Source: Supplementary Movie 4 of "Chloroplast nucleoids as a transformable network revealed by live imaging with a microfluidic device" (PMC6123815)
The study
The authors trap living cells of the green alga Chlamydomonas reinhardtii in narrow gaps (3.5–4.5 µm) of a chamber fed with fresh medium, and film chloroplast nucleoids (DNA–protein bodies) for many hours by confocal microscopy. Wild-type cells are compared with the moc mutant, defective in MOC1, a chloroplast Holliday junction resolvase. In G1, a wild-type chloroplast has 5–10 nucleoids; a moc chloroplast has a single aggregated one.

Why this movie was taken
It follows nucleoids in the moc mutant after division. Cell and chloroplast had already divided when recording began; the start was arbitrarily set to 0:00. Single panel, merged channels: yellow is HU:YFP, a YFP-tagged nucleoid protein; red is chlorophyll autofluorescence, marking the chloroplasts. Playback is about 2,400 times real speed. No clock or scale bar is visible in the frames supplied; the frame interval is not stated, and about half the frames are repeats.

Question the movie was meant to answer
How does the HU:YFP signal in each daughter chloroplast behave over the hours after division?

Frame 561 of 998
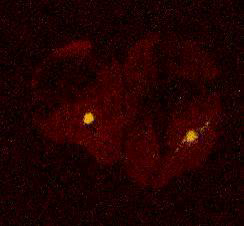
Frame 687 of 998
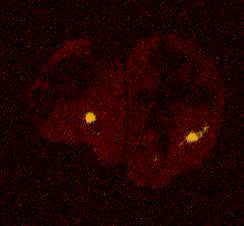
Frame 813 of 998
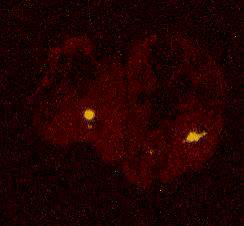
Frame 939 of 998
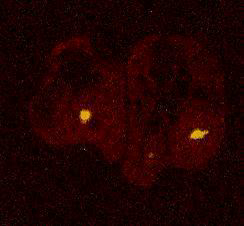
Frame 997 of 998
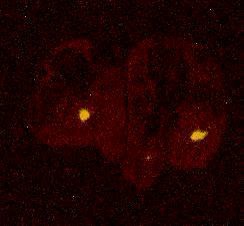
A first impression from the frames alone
The spindle-shaped nucleoid points at the distant basal speck and keeps pointing at it as both turn. Seen in frames: the line from the outer bead through the core, continued inward, passes close to the basal speck. By eye the match is rough in 655-687 and tight in 769-826. The nucleoid axis and the core-to-speck direction flatten together, from about 30-35 degrees to about 20 degrees. From about 854 the match loosens as core and speck move apart. Earlier notes treated the speck as unrelated to the particle axis. Inference: the speck may be the farthest bead on a thin DNA thread too faint to see, with the spindle elongated along that link. Uncut junctions in moc could supply such links. Alternatively, both may follow one thylakoid or envelope track, or turn together as parts of one chloroplast. A chlorophyll-poor slit lies near the direct path, so any link would have to skirt it or run out of section. With one cell, chance alignment is possible.

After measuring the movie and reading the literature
DNA body briefly lines up with distant speck
In one mutant algal cell, the faint outline of a growing chloroplast DNA body roughly pointed at a small distant speck in 9 of 12 time blocks, but its bright core did so in only 1 of 12 and had turned beforehand without the speck, so no physical link is shown.

The decisive tests (other moc cells, z-stacks, cutting a link) cannot be run here, and several that could be run went against a link.

After division in the moc mutant, the poorer sister chloroplast rebuilds its nucleoid. HU:YFP particles form an arm on each side of a core, so the body looks like a spindle. A separate speck appears in the same chloroplast about 45 pixels away. The first reader thought the spindle points at it and keeps doing so as both turn.

For the faint outline this is roughly right in one cell. In 9 of 12 blocks between frames 652 and 830 its axis lies within 3 degrees of the speck direction, and both go from about 32 to 20 degrees. For the bright core it is true in 1 of 12, and for the inner arm, which should lead to the speck, in 3 of 12. The core had already turned from 39 to 22 degrees at 609-693 while the speck direction stayed at 30-32. After 861 the match is lost.

Do they turn together? Their trends agree (0.96), but with trend removed the correlation is 0.27, and the left sister's nucleoid, which has no part in this, gives 0.59. A lag test gives p = 0.021 in the chosen window and 0.36 over the longer series. The speck's apparent jump, which seemed to lead the axis, is at least partly a handover: old and new positions are bright at once.

A straight thread is not seen, although an injected one of peak 1 grey level would be. Of 30 curved paths, one pair gave a weak ridge at 655-735 that is absent at 735-830; I count it as unresolved background. The chloroplast turns only about 2 degrees.

I favour a temporary near-coincidence. What is seen is the angles and their loss; why the core turns, and the depth of the speck, are untested. My first idea, that absorbed particles alone turn the axis, does not hold, because the core turns too.

No other movie gives a repeat (0 of 4). The paper displays the speck in Fig. 3c-e without describing it, and its kymograph shows a separate column. It already proposes invisible fibres between nucleoids. Its other figures do not show this cell. Searches found no report of such pointing. A hidden tether stays possible, at about one in ten.

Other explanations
1. HIDDEN DNA-PROTEIN LINK, about 12%. For: outline match; p = 0.021 within the window; the authors' model of undetectable fibres; one weak curved ridge, bulging below the straight path, in 655-735: 0.72 +/- 0.09 grey levels at sagitta -14 px. Against: that ridge is one of 30 arcs tried, lies near the 99th percentile (0.76) of random 18-px segments, and is 0.21 +/- 0.26 in 735-830, when the alignment is as good; points (a)-(f). A bare or out-of-section fibre would not be seen.
2. SHARED TRACK or chloroplast geometry, about 15%. For: lower rim roughly parallel at 611-721 (36 to 34 deg). Against: 721-826 rim turns 3 deg, axis 10; the rim turns most after 861, when the speck direction does not follow.
3. RIGID TURN of the chloroplast, about 2%. Best red-channel rotation 665-826 is 2 deg against 12 needed; added rotations of -12 and +12 deg were recovered.
4. DISPLAY ARTEFACT making the speck, under 1%. Compression and saturation can still bias the core axis; not quantified.

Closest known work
Nearest: PMC6123815 (opened; source). Same cell; speck plotted in Fig. 3c-e; general model of fibres joining nucleoids. What is left as new is only the measured, temporary alignment of the outline in one cell.
PMC2923531 (opened, keyword passages): Arabidopsis YlmG; filamentous nucleoid networks and nucleoids beside thylakoid puncta; plant, still images, no orientation toward a distant nucleoid.
PMC4154389 (opened, keyword passages): review of plastid nucleoid structure and membrane anchoring; supports the track rival in general.
Not opened: PMC7078210, PMC11183143 (MOC1 structure), PMC4154442 (WHIRLY1), PMC5595809 (live mitochondrial nucleoids). Openings seen in searches do not describe such pointing.

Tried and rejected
Straight bridge with injected-thread control: nothing. Curved bridges: 30 arcs, one weak ridge in one window, not in the next. Chloroplast rotation with rotation control: too small. Rim tangent: wrong timing. Lag between speck step and axis: p = 0.021 in window, 0.36 overall, and the step is at least partly a handover between two positions. Left-nucleoid landmark: r = 0.59 from shared drift. Movies 2 and 3: no usable repeat. Timing claim corrected; the outer-arm line misses by 5-6 px at 609-637 and 0-3.4 px at 665-847.

